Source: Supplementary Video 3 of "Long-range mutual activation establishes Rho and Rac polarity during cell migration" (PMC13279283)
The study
The authors use optogenetics, mechanical perturbation and modelling in human neutrophil-like HL-60 cells and other cells to ask how the GTPases Rac (front of a migrating cell) and Rho (contractile back) come to lie at opposite ends of the cell.

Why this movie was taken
It belongs to the tests of whether a mechanical change alone, without switching on Rac by light, affects Rho. Water is added directly to the imaging medium (70% final) as a hypotonic shock, used to raise membrane tension. Cells express AnillinRBD, a biosensor that binds active Rho, preferentially RhoA; it is shown in blue on white, darker where there is more signal. Confocal time-lapse at 37 °C. Eight panels (two rows of four), apparently one main cell each; the label "+H2O" appears in a panel once water has been added. The printed clock runs from 0 to 290 s; the frame interval is not stated. Scale bar 10 µm.

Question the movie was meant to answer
Does the amount or distribution of the Rho biosensor change after water is added, and if so where in the cell and when?

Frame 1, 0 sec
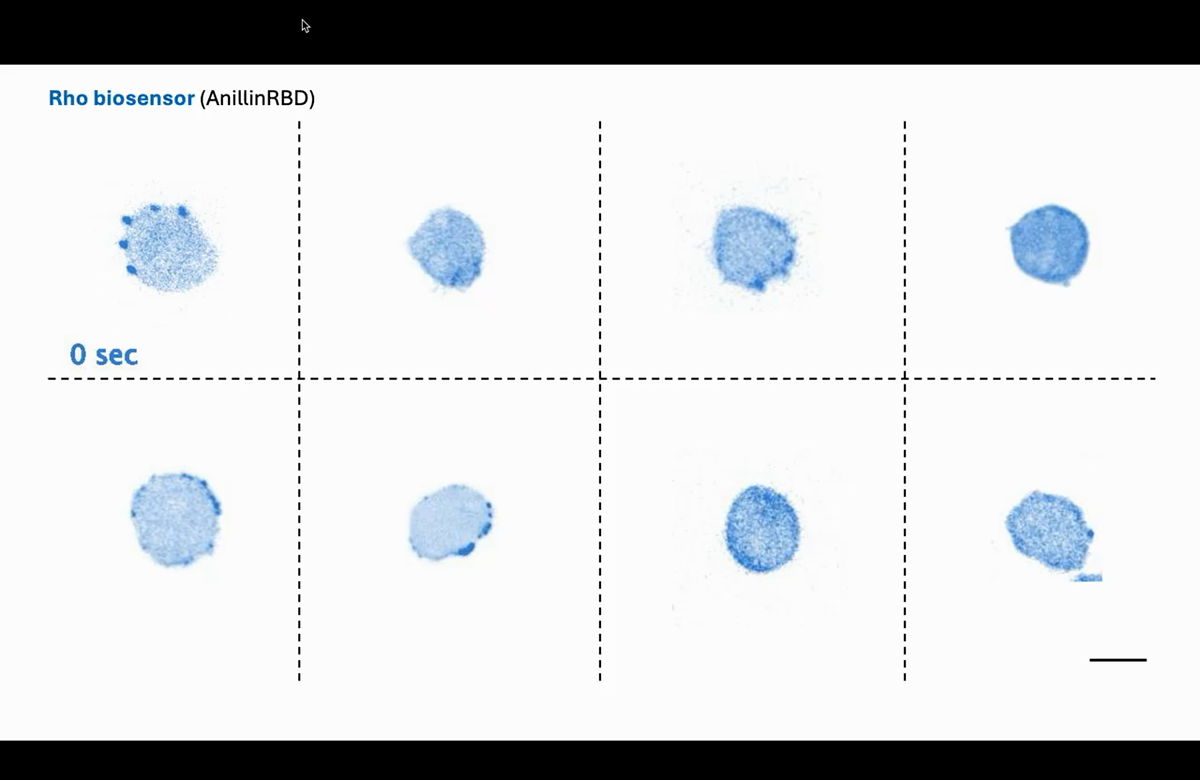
These HL-60 cells behave like neutrophils: when they polarise, Rac drives branched actin growth at the front, while RhoA, through ROCK, activates myosin II to contract the rear. RhoA acts from the plasma membrane when loaded with GTP. AnillinRBD binds that active form, so sensor gathering at the cell edge reports local Rho activity, whereas sensor in the interior is largely an unbound cytosolic pool whose level also depends on expression. Diluting the medium will drive water into the cells, swelling them and unfolding their membrane reserves until the membrane and its attached cortex come under greater tension. The experiment asks whether that mechanical change alone recruits active Rho.

No panel yet carries the water label, so this is the resting state, and Rho activity is already uneven in several cells. Five discrete foci stud one side of the first cell; the cell below it has patches along its margin, and its neighbour concentrates sensor on one flank, probably a contractile rear or small retraction structures. Others, such as the last cell in the upper row, hold mostly diffuse sensor with little enrichment at the edge. The cells are compact, about 13–16 µm across, without an obvious broad leading edge, so front and back cannot be assigned confidently from one frame.

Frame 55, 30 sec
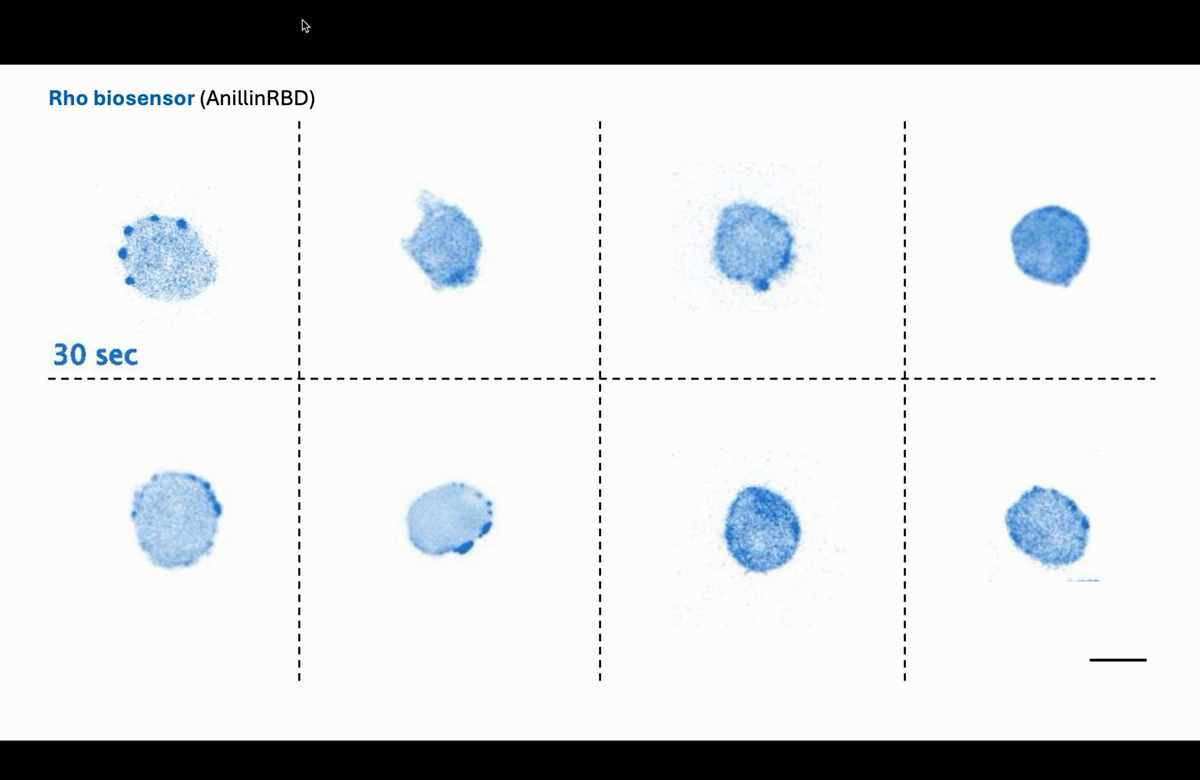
The cells are still in undiluted medium, with no water label in any panel, so these 30 seconds give the baseline: Rho activity keeps its place while individual cells remodel slowly. The second cell in the upper row now reveals its polarity. Mostly between 20 and 30 s it pushes out a thin, ragged, sensor-poor protrusion roughly 2.5–3 µm long, while AnillinRBD stays concentrated on the opposite side. That speed and shape suit actin polymerisation, probably Rac-driven, although Rac is not imaged here, and little cytosol in so thin a sheet would also make it pale. I can now assign this cell a front and a back, which the first frame did not allow.

Elsewhere, the first cell keeps all five foci and the lower second cell keeps its enriched flank, so Rho is held in stable local domains. The third upper cell's marginal focus becomes rounder and stronger, perhaps a small contracting tip, although every cell reads brighter after the first time point, so part of that gain is not Rho. The last lower cell draws its protruding focus in until it lies flush with the edge, but AnillinRBD stays there, so the site persists while its shape changes. Water must produce changes beyond this spontaneous turnover.

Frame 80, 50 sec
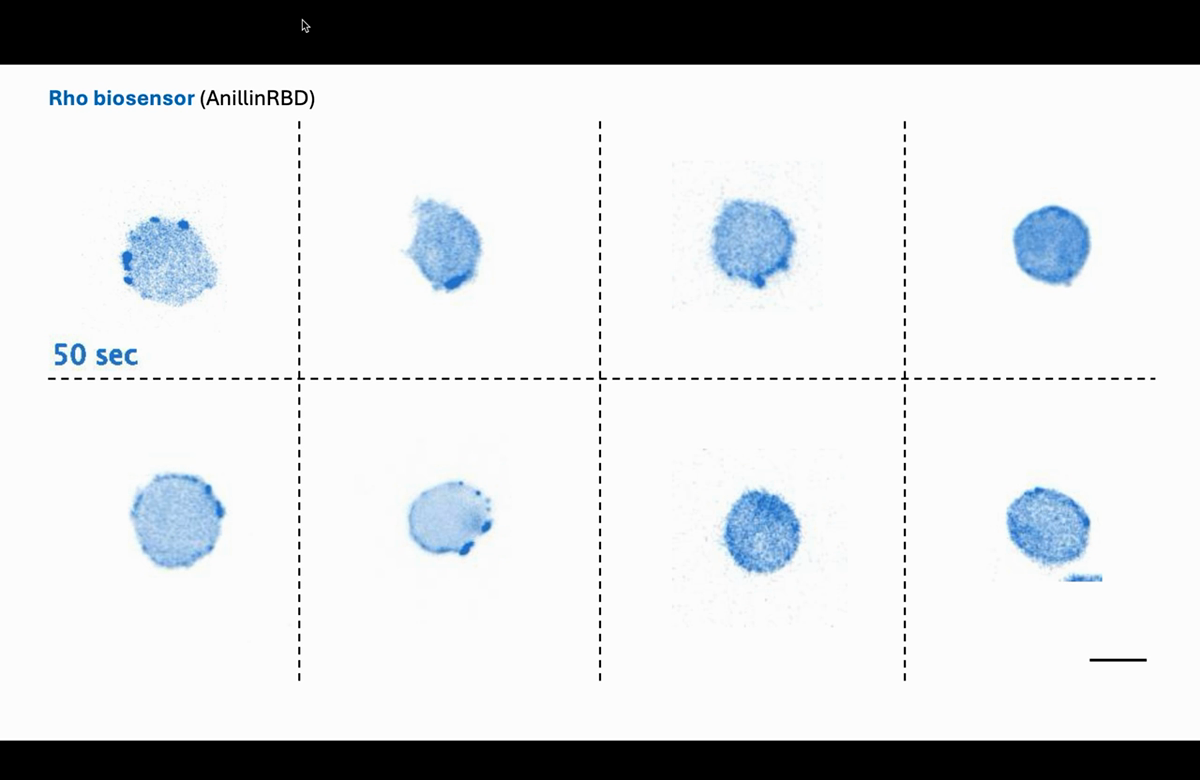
No panel carries the water label yet, so the cells are still spontaneously remodelling, and active Rho now proves more dynamic within its domains than the first 30 seconds suggested. The polarised second upper cell gathers AnillinRBD into a compact rear cap over these 20 seconds, while its ragged front stops lengthening, draws back by about 1 µm and broadens. Rho is probably building up myosin contractility at the back, though myosin is not imaged and the cap could partly be membrane bunching as the rear draws in.

The first cell no longer keeps five separate foci: one fades by 40 s, and its neighbour grows into an elongated patch by 50 s, while the other foci persist on the same side. The lower second cell's largest rear patch shrinks and stays on that flank. Individual foci thus turn over within about 10–20 seconds while the Rho-rich side holds its position. The nearly uniform fourth upper cell hardly changes. No cell visibly swells, so none of this can be attributed to membrane stretch.

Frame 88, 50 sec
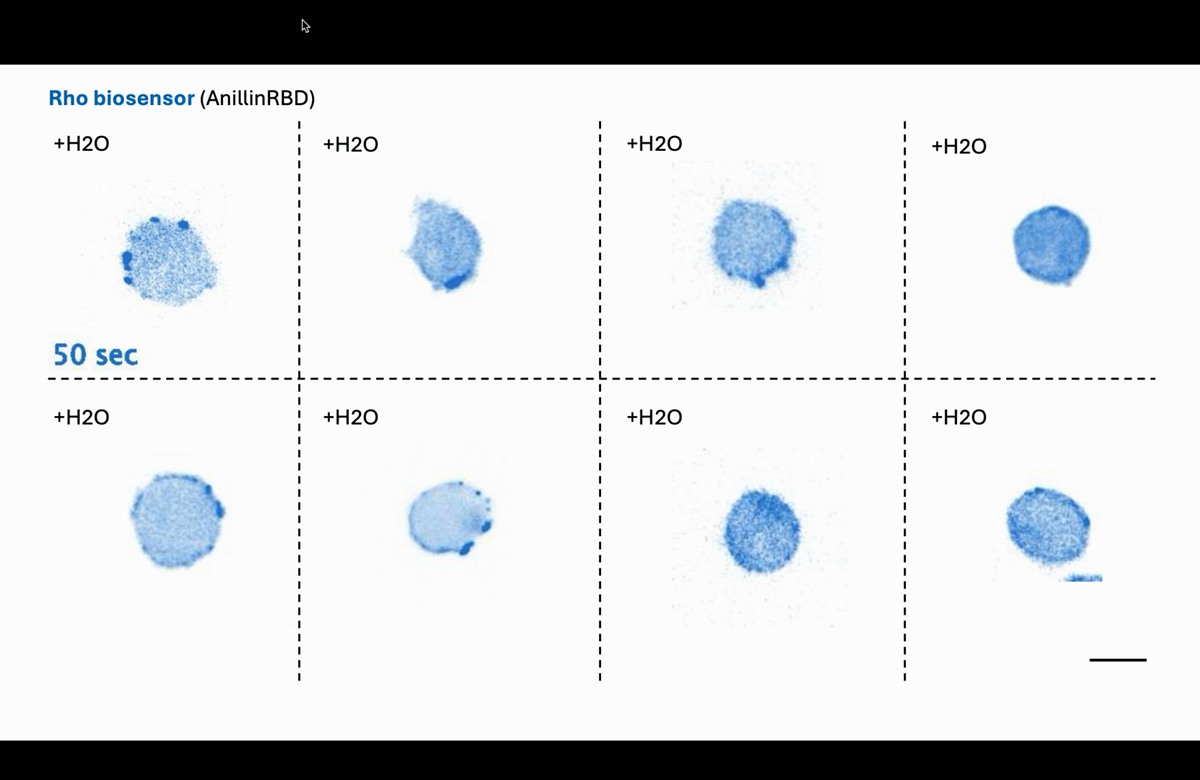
The water label now appears in all eight panels, but the clock still reads 50 s and every cell keeps the same outline and sensor pattern, so this is the state the shock acts on, not a response to it. Rho activity is still confined to each cell's established domains: the patches on one side of the first cell, the rear cap of the polarised second upper cell and the tip-like focus of the third. The fourth upper cell remains almost uniform, which makes it a useful test of whether stretch can recruit Rho where little was enriched before.

Dilution to 70% water should leave the cytoplasm strongly hyperosmotic, drawing water in over seconds to tens of seconds. In other work on HL-60 cells, diluting from 280 to 140 mOsm left membrane tension and polarity unchanged, whereas 70 mOsm raised tension and abolished polarity (PMC4900667). This shock should come close to the stronger one, but cells seem to hold reserves, so tension may lag volume. Swelling also dilutes cytosolic sensor, so a paler interior alone would not show Rho activation; gain at the edge would be stronger evidence.

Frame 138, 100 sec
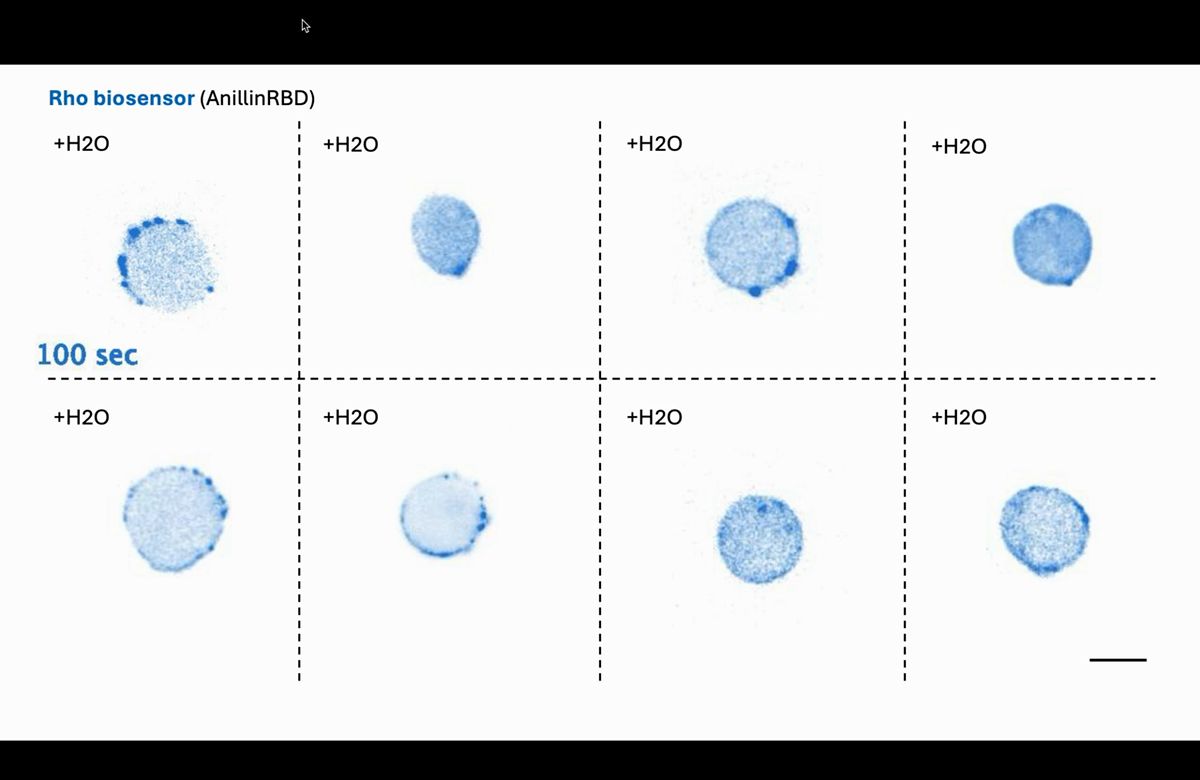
The cells are taking up water and rounding, and in several of them active Rho gains at the edge within 10–30 s of the label, mainly on or beside sides already enriched. By 100 s the third upper cell and all four lower cells have widened by roughly 10–15%, implying perhaps 40% more volume if spherical. The third upper cell does most of this by 80 s, while the first three lower cells are still growing. Swelling dilutes cytosolic sensor and explains part of the paler interiors.

Dilution cannot explain new or stronger foci. The third upper cell's marginal foci strengthen from 60–70 s, the first cell adds foci beside its existing ones by 80 s plus a small one on the opposite side, and the last lower cell builds a clearer rim with patches from 60 s. Tension probably promotes Rho activation or retention there, though tension itself is not measured. In the first and third lower cells the edge mainly stands out because the interior fades.

The responses differ. The polarised second upper cell loses its ragged front between 50 and 80 s, but its outline narrows rather than swells, so stretch is not shown to be the cause; its rear cap holds until about 80 s and then shrinks. The lower second cell's large patches break into smaller foci while the rim next to them strengthens and its far upper margin empties. The fourth upper cell gains only a small tip focus, so the shock does not recruit Rho uniformly.

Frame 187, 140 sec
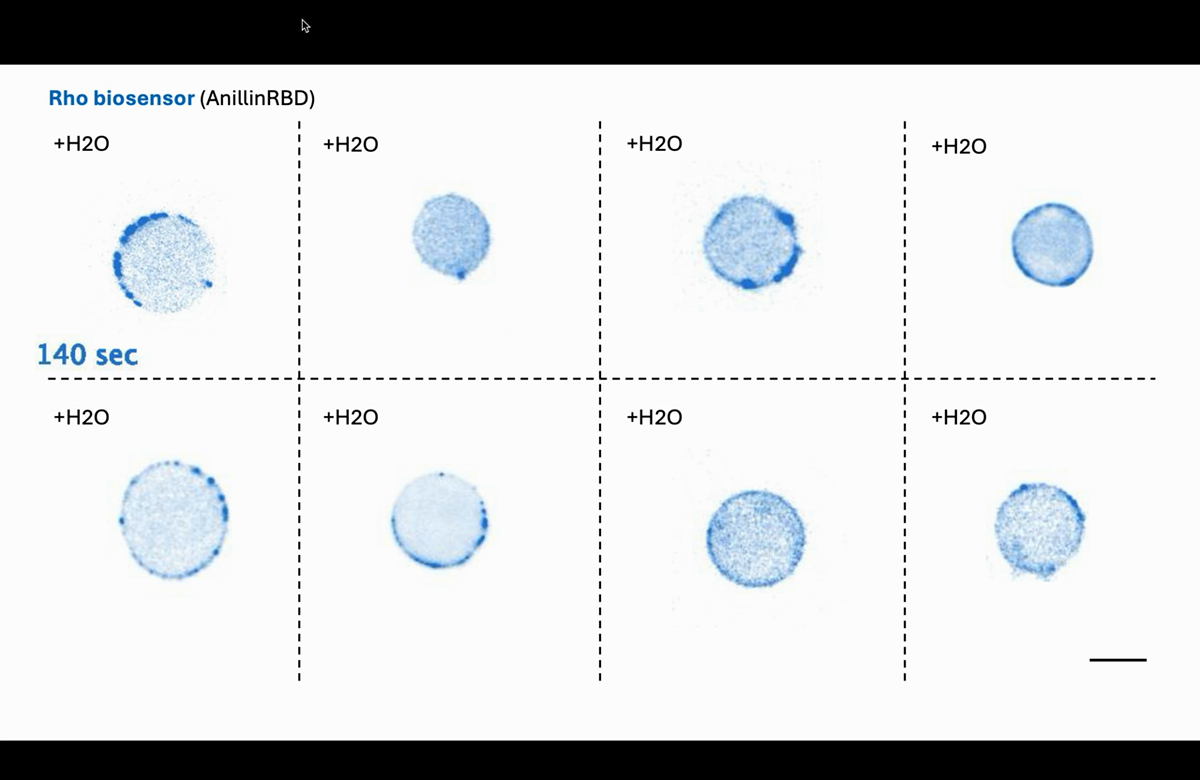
The swollen cells hold or gain active Rho on their cortex while their interiors pale, and the clearest responder is the fourth upper cell. From about 120 s AnillinRBD marks a rim around nearly its whole edge, strongest at its tip focus. The interior loses about a third of its signal over these 40 s while the edge keeps its level, yet the cell widens by only 1–3%, far too little for dilution; sensor has probably moved from cytosol to membrane-bound Rho.

The first three lower cells go on swelling, to about 20% wider than before water. The third of them gains a faint, almost continuous rim, but its edge does not brighten outright, so bound sensor retained while the cytosol dilutes could account for part of it. Where Rho was already polarised, growth is local: foci in the first and third upper cells enlarge and merge into arcs, leaving much of the opposite margin weak, and the lower second cell still leaves its far upper margin almost bare. Tension may therefore act globally while existing Rho domains amplify it, perhaps through GEF feedback.

The second upper cell begins to widen only after about 110 s and rounds with only a tip focus. The last lower cell pushes out a ragged bulge, possibly a bleb, where its lower patch weakens.

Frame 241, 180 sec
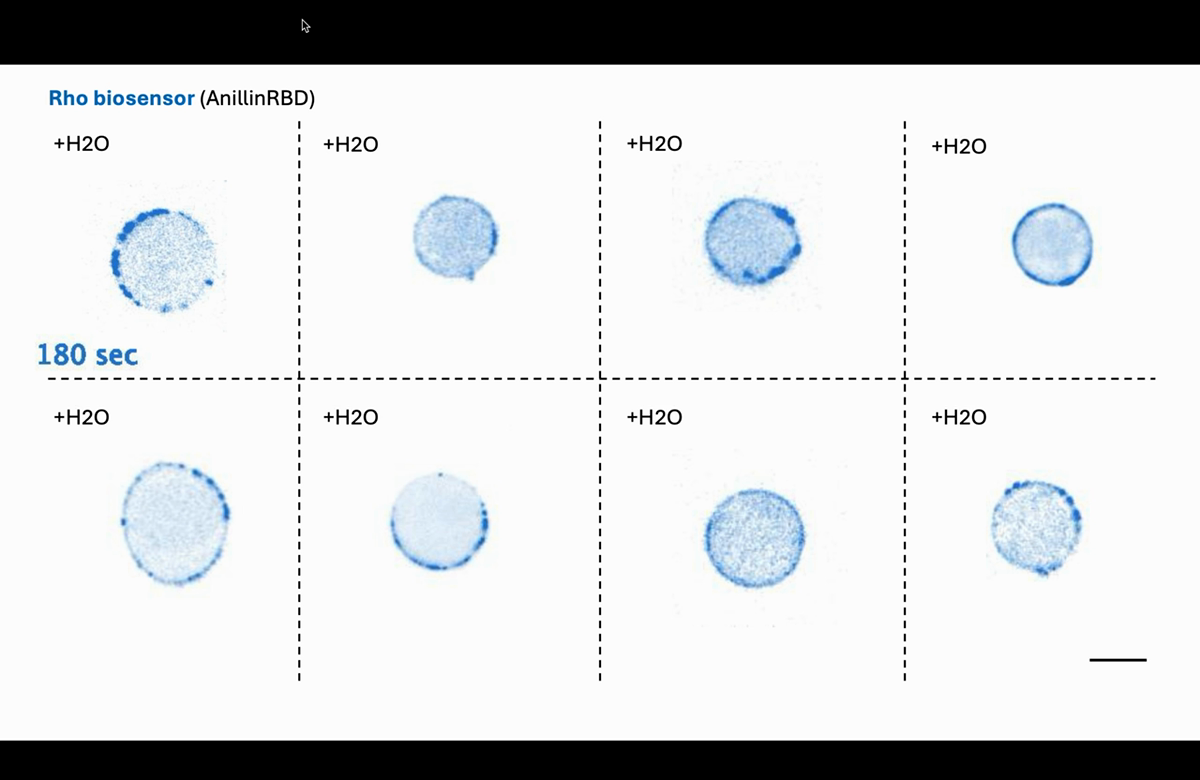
The lower cells have nearly stopped swelling, yet active Rho stays on their cortex, so its retention there does not depend on continuing volume increase. The first and second upper cells still widen by about 4–5%, whereas the third is slightly narrower than at its peak near 120 s, so the upper cells are not all at the same stage. The fourth upper cell's rim strengthens further against its paling interior and its lower patch thickens.

The second upper cell now responds late, while it is also swelling late, which fits a link between stretch and Rho. From about 150–160 s AnillinRBD builds an arc on the flank beside its tip while the tip focus fades in place. Because the tip stays put as the arc appears, the cell has not simply rotated; Rho is probably being activated anew along the cortex, although lateral spread from the tip is possible.

The last lower cell draws in its ragged bulge by 150 s, and sensor gathers there as its interior pales and foci sharpen along the opposite edge. In other cells a new cortex forms inside a bleb and is thought to be contracted by myosin (PMC4632591), which favours the bleb reading. In the third upper cell the arc splits into separate foci while the opposite rim gains modestly, suggesting Rho clusters still rearrange within a broader activation.

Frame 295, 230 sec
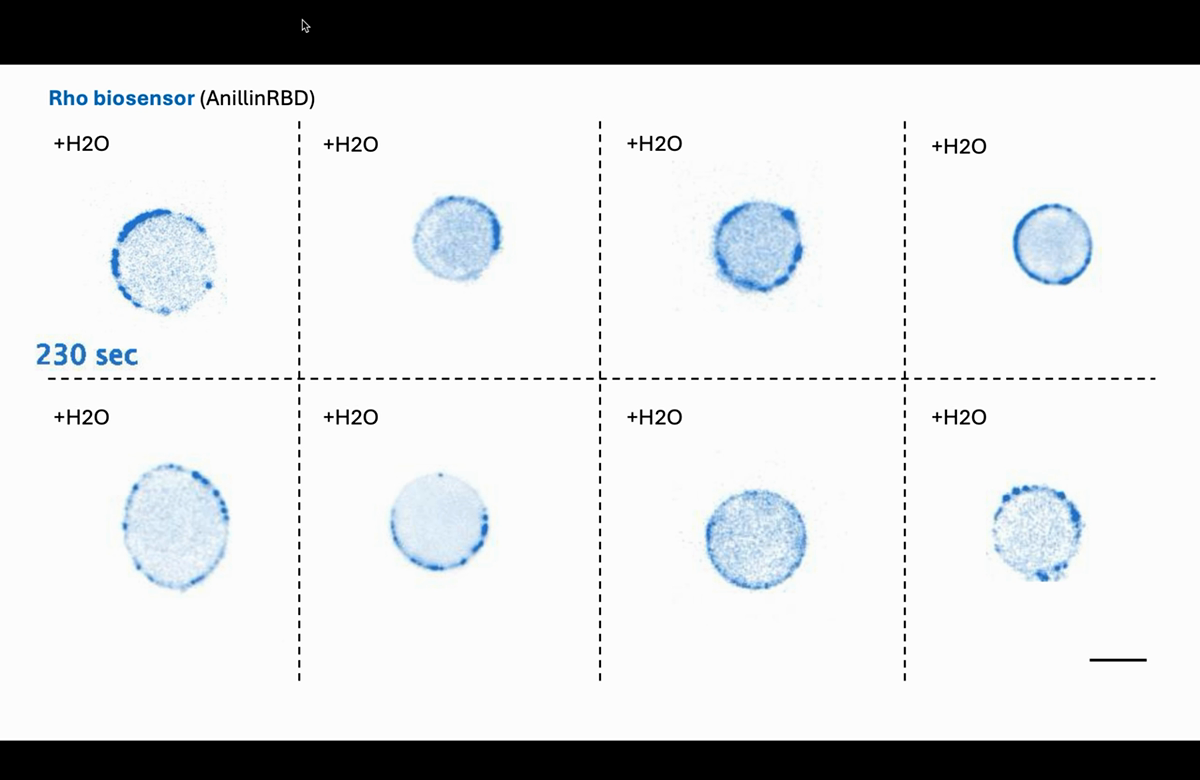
The second upper cell completes its late swelling by about 210 s and the others stay enlarged, while active Rho is still consolidating on the cortex about three minutes after dilution, so in most cells the response outlasts the initial stretch. The second upper cell shows this best: its flank arc thickens from about 200 s and extends along the adjoining edge as its tip is absorbed, while the opposite margin stays weak. Rho therefore settles into a new asymmetric domain rather than a uniform rim, probably because local positive feedback amplifies a global mechanical input.

The fourth upper cell's rim also becomes uneven: from about 190 s AnillinRBD thickens along one whole side, on top of its lower patch. The first upper cell's foci fuse into a longer arc, with weaker foci on the far side. The third draws in its Rho-rich flank and rounds by about 200 s, consistent with local contraction, while its opposite rim strengthens. A pale bulge then appears at its lower edge, possibly a bleb.

The last lower cell joins flank foci into an arc, but its earlier bulge protrudes again with sensor clusters inside, so that retraction did not last. The third lower cell changes little and keeps its rim without obvious adaptation.

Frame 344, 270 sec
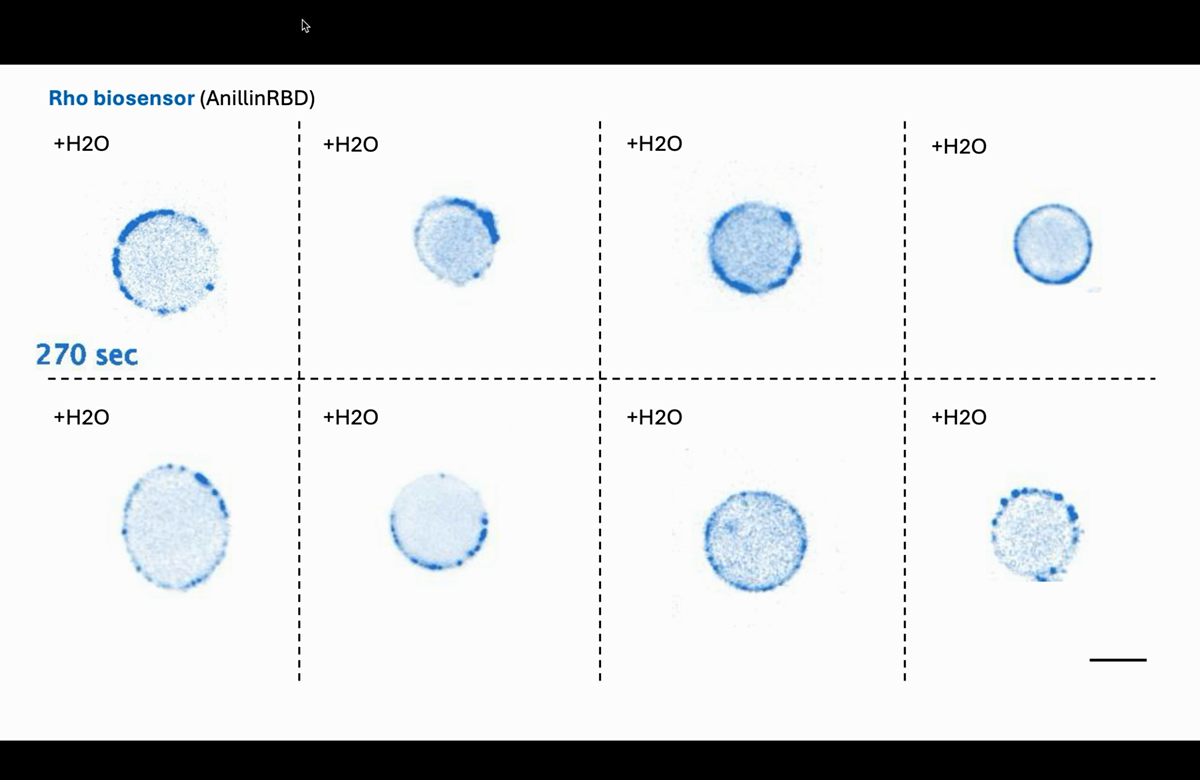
The cells stay swollen while active Rho keeps moving between cortical domains, so more than three minutes after dilution the response is still reorganising rather than fading overall. The second upper cell changes most: by 250 s its flank arc has thickened and spread around the adjoining edge, while the opposite margin stays pale. Its outline turns slightly angular beside the arc, which would fit contraction by Rho-driven myosin there, though myosin is not imaged. A small focus also reappears near its former rear by 250 s, so the old site can still gather Rho.

In the third upper cell, the pale lower bulge is gone by about 250 s and AnillinRBD forms a dense crescent along that edge. That sequence supports a bleb being drawn back by a Rho-rich cortex. In the fourth upper cell the thick arc along one side, strong until 250 s, fades by 270 s while the lower patch lengthens into a crescent. A single cell can thus lose Rho from one stretch of cortex and hold it on another without visibly changing size, as expected if local feedback rather than stretch alone sets the pattern.

The first lower cell fuses flank foci into one elongated patch, and the first upper and lower second and third cells largely keep their patterns. The last lower cell holds beaded foci, but its bulge is cut by the panel edge, so its retraction cannot be judged.

